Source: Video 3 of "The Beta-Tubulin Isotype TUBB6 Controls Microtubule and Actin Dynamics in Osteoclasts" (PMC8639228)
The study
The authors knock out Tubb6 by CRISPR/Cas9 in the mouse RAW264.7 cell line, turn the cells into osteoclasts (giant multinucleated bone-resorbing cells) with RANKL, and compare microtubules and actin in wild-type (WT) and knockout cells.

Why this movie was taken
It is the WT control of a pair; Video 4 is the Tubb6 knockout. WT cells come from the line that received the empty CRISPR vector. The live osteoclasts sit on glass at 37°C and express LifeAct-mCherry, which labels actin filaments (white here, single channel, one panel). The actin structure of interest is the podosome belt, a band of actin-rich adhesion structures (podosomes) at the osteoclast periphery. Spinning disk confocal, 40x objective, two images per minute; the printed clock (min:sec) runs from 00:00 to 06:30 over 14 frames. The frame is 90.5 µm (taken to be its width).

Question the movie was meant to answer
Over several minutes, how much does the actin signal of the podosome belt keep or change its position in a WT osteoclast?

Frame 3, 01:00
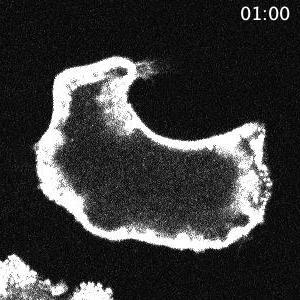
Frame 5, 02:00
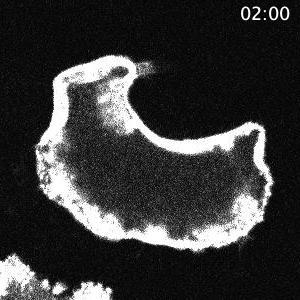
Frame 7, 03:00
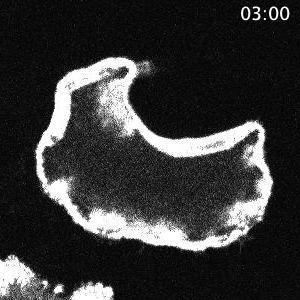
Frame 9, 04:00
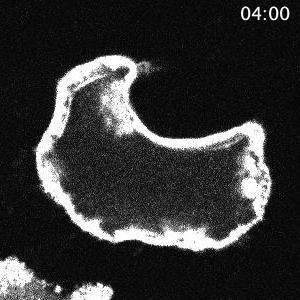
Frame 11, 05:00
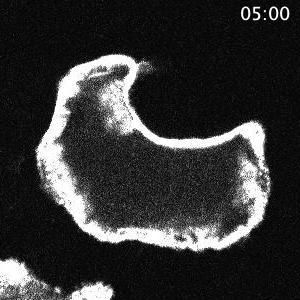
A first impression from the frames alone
The travelling dense zone slows as it nears belt that was recently active. Seen: after the quick early advance described in the notes (about 17-18 µm in a minute), the leading end of the dense zone moves on much more slowly from 03:00 to 05:00, roughly 5 µm/min by eye in the close-ups, then stops being a distinct front. The belt ahead had carried the opposite end's dense zone at 02:00-03:30. Established: in excitable media, waves slow or fail in tissue that has not recovered. Inference: a refractory tail on the belt would explain the slowing. Depletion of available actin, or stronger adhesion at this corner, would also fit. The summary stresses a similar speed in both rounds and misses the slowing within a round.

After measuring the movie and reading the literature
Apparent actin wave slowdown is mostly zones merging
In one osteoclast, a dense actin zone that seems to brake as it travels round the cell edge is mostly a fast zone joining a slower one already ahead of it; a small slowing in the last minute remains unexplained.

In one wild-type osteoclast, thick zones of actin travel along the podosome belt. The first reader saw one zone run fast, then brake from 03:00 to 05:00 as it approached belt just left by the opposite zone, and suggested a refractory tail. There is one such event in one cell, and the tests that would settle mechanism (more cells, longer movies, inhibitors) cannot be run here.

Two measurements go against my reading. The front does slow at the end, from 8.0 um/min at 03:00-04:00 to 4.0 at 04:00-05:00. And its speed before 03:00, though 6.4 um/min in the median, scatters widely between threshold settings when no position windows are imposed.

The slow late advance itself is real: 102.8 to 114.8 um along the outline in two minutes, without drift. The belt ahead had indeed been thick shortly before.

The sharp braking at 03:00 is mostly something else. Until 02:30 there are two thick zones. The rear one moves in steps at about 13 um/min and reaches 84.5 um at 02:30; a separate patch ahead already has its edge at 94.8 um at 01:30 and 100.5 at 02:30. A thin notch separates them at 02:00 and 02:30, at 3 of 3 thresholds, and fills by 03:00. The edge followed after 03:00 belongs to the patch, and its steepest flank shows no drop at 03:00. The fast minute spans a jump from one zone's edge to the other's. Simulated fronts show that the edge finder would have detected true braking, though they are idealised.

Recovery time does not order the speeds as a refractory tail predicts: belt thin for 1.1-1.2 min was entered at 6.6-9.6 um/min, belt thin for 1.6-2.5 min at about 4. The late slowing lies in that longer-rested belt. This weakens the idea for this front and does not exclude refractoriness in belts generally. A slower bottom sector is possible: slow in 2 of 2 rounds, but one has three frames, and the second lower-left speed is uncertain (11.4 um/min, 3.7-13.7). Recurrence every 3-4 min confounds place with timing. Decay of the patch could also explain the last minute.

None of three other movies offers a comparable zone. The paper reports overlap and podosome life span only. The nearest paper, PMC5550915, already describes brief directional actin flow in osteoclast belts; stalling and annihilating actin waves are known in fibroblast ruffles. What is left as new is at most a pair of front speeds in one cell.

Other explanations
1. Refractory tail as cause of the slowing (about 15%). FOR: the front re-enters belt thin for only 1.1-1.2 min (s 103-112; median round the belt 1.4, 10-90% 0.8-2.0), and crosses belt rested about 1.8 min at about 13 um/min in the lower left; the late slowing to 4.0 um/min is real. AGAINST: within the sector the longer-rested belt was entered more slowly (6.6-9.6 um/min after 1.1-1.2 min; 4.3 after 1.6; 4.2 after 2.5), and the late slowing falls in that longer-rested belt; s=118-126 is not properly re-entered though s=133-136 recovered in 0.6-0.9 min. Positions are smoothed, hence not independent. The decisive tests (longer movies, more cells, CK-666 or myosin inhibition) cannot be run here.

2. Place-dependent speed, as an addition (about 40%). FOR: bottom sector slow in 2 of 2 rounds (4.5 and 6.4 um/min), lower left faster in 2 of 2. AGAINST: the earlier bottom front has 3 frames; the second-round lower-left figure was inflated by a possible merge at 06:30, and without it is 11.4 um/min with a wide range, 3.7-13.7; place and phase are confounded by the 3-4 min recurrence.

3. Actin depletion or decay of the patch (about 10%; could cause the late slowing). FOR: bright belt area (s 40-160) 763 to 614 um2 from 01:00 to 04:00. AGAINST: back to 719 at 05:00 as the front stops; clipped images are a poor actin measure.

4. Drift or threshold artefact producing the slow advance itself (<5%): drift <=0.3 px, medians agree over 20 settings.

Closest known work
Nearest: PMC5550915 (opened at passages). Same cells (RAW264.7 osteoclasts) and structure: short-lived directional bulk actin flow in podosome belts (n=84), travelling waves in podosome-free areas, and, citing earlier work, actin oscillation in belts. Different: no speed along the belt against recovery time.
PMC5979552 (opened at passages): review; actin waves proposed in sealing-zone formation; sporadic multidirectional flow in belts; 3.32 um/min in the zipper-like structure.
PMC12111861 (opened at passages): review; podosome lifetimes about 2 min, rosette oscillations 2-4 min.
PMC10202956 (opened at passages): podosome-cluster waves in dendritic cells, no fixed wave speed, about 3 um scale.
PMC4289068 (opened at passages): fibroblast dorsal ruffles; colliding waves annihilate, once about 12 um before contact; fronts stall near cell edges. Closest to the claimed effect, in another structure.
PMC10834693 (opened): no match for LifeAct, wave or overlap.
Left as new: at most front speeds of zones along one osteoclast belt; no refractory effect.

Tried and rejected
Pixelated outline gave a striped map; replaced. Position windows were suspected of forcing a steady patch speed: removing them kept the medians but widened single-setting early slopes. Second-round lower-left speed 13.7 um/min was narrowed to 11.4 (3.7-13.7) after dropping a frame that may contain a merge. Speed against rest time had the wrong sign for the refractory idea; its p value is ignored because of smoothing. KO outline includes neighbouring cells, used qualitatively.

